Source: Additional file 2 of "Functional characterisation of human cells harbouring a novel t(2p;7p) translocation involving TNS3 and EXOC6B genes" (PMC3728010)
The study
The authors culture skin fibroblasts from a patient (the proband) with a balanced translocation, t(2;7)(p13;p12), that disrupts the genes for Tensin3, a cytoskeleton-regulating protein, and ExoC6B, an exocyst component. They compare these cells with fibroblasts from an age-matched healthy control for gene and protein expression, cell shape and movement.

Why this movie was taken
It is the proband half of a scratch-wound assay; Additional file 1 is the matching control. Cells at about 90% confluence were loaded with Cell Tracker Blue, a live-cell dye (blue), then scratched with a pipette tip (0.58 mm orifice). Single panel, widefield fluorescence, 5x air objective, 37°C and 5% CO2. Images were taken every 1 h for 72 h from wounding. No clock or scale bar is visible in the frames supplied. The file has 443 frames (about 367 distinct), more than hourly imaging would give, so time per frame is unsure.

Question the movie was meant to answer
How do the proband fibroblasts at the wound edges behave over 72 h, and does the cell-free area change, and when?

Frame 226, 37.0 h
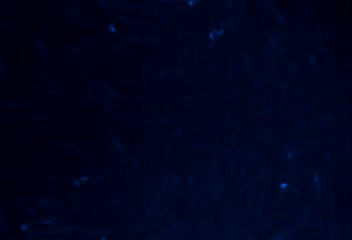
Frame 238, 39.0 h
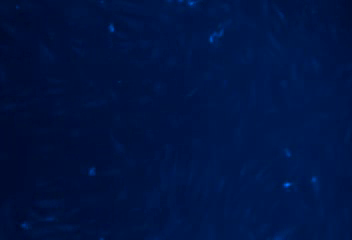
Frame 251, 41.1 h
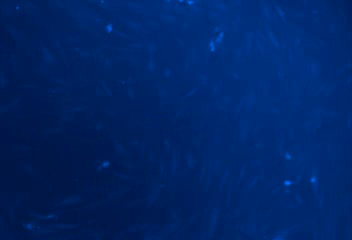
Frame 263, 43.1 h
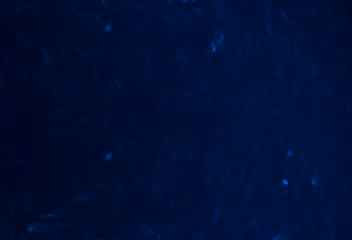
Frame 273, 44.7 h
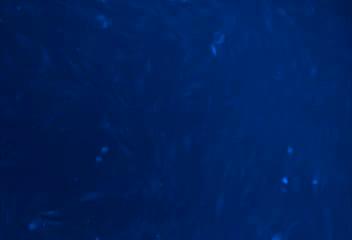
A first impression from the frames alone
Two labelled bodies stay paired for about a day and a half, advance together, then stall together. From about 35-39 h to the end, a compact body and an elongated body keep nearly the same spacing and slant. They shift inward and along the wound together until about 49-51 h, then nearly stop together, while other bright cells part, turn or reverse. The notes follow these bodies one at a time and do not explain the pairing. Fibroblasts usually separate after contact, so lasting partnership would be unusual. They could be a leader and a follower, two sister cells, or one very stretched cell whose thin middle is too dim to see. The last option would suggest slow rear release, which is relevant to a cell with disrupted TNS3.

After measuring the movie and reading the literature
Two wound cells travel together, then stop
Two dye-labelled bodies in a patient's skin-cell wound kept about the same spacing for some 38 hours and stopped when most tracked cells slowed; they are probably two neighbouring cells in contact, and tracks in the healthy-cell movie include similar travelling pairs.

The needed test, one cell or two, cannot be run: there is no membrane or nuclear label. A tail-direction measurement meant to stand in for it was inconclusive. The elongated body's identity is also uncertain for a few hours, when a third feature merges with it at frames 281-297, although its brightness relative to the compact body runs smoothly through.

What is seen is one pair in one movie. The movie crossfades between hourly images, six frames each. Two bodies enter at the lower left, close from 130-147 to 80 um by hour 35, and then stay 80-111 um apart in 39 of 39 hours. Both travel about 140 um with correlated displacements (0.86), much of it in one surge at hours 47-51. That surge is not drift, and the four nearest tracks did not move the same way, so it belongs to the pair or its immediate surroundings. The claimed constant slant is wrong: it turns from about 15 to 46 degrees and back below 30.

The stall is real but shared. All 8 other tracks long enough on both sides of hour 52 slow; after hour 52, 2 of 13 others still move at 6-7.5 um/h. The paper reports closure by 60 h and nearing confluence. Crowding as the cause here is inferred.

The link between the bodies comes and goes. An arch joins them at frames 193-217, it is not consistent at hours 38-44, and it returns in 24 of 24 hours from hour 50. With the convergence, this fits two cells in intermittent contact better than one stretched cell, but one cell with a dim middle remains possible at about 12%.

It is probably not special to the patient's cells. In the control tracks, 4 of 246 long-lived neighbour pairs also travel with spacing as constant, against 0 of 8 other proband pairs; these were not checked by eye and are not independent. In shorter windows, 1 to 4 of 21 moving proband windows hold spacing as well.

Cells that stay together after collision are described (PMC3773336; PMC4552721), and density slows epithelial sheets (PMC5990758). I judge this an ordinary two-cell association in a closing wound. Nothing here supports a rear-release defect or a Tensin3 effect; neither was tested.

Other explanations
1. One stretched cell with a dim middle, slow rear release: about 12%. For: an arch at frames 193-217, a link in 24 of 24 hours after k50, and a shared surge not seen in the four nearest tracks. Against: convergence, no consistent link at k38-44, and about 30 degrees of turning. Decisive test (membrane plus nuclear label) cannot be run.
2. Different cells substituted for the elongated body at frames 281-297: about 12%. For: merging third feature and jump. Against: smooth peak ratio and simultaneous surge of the compact body.
3. Sister cells: about 4%. No division seen; they converge. Division outside the field is not excluded.
4. Artefact (drift, repeated frames, compression) as sole cause: about 2%. Against: median drift near zero, and 2 of 13 others still move. Compression limits the shape evidence.
Within the best explanation, adhesion and mere proximity are not separable. Chance matters: 1, 2 and 4 of 21 moving windows of other pairs kept 12-h spacing as well as this pair (starts k37, k38, k40), and the pair was picked by eye.

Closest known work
Nearest: PMC3773336 (opened at passages). Neural crest cells that collide may not dissociate and 'remain together', with nuclear distance constant while together. Same: near-constant spacing after meeting. Differs: cell type, short contacts, no filling wound.
PMC4552721 (opened at passages): some cell types stay in contact after collision; confinement preserves contacts.
PMC5990758 (opened at passages): density lowers velocity and jamming slows migration, in epithelia.
PMC2632886 (opened at passages): Tensin3 knockdown increases migration; no pair or tail phenotype in those passages.
PMC7463699 (not opened, abstract seen): FAK and the fibroblast rear.
Left as new: only the long duration (39 hours sampled) in one patient-cell pair, with tracked look-alikes in the control.

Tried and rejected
- Stage drift for the surge: median step <1 um.
- Repeated frames for the stall: 2 of 13 other tracks move on.
- Regional stream for the surge: not supported by the four nearest tracks.
- First null (35-49 h, 50-73 h): 6 pairs each and did not exclude the target; discarded. Replaced by 12-h windows without the target, still few and mostly earlier hours, and by pairs sharing at least 24 h.
- Link test for one cell: random-line null; cannot tell contact from continuity.
- Tail-direction test to separate two cells: inconclusive. My earlier statement that each body clearly has its own process is withdrawn.
- My earlier statement that the control shows no comparable pair is withdrawn.

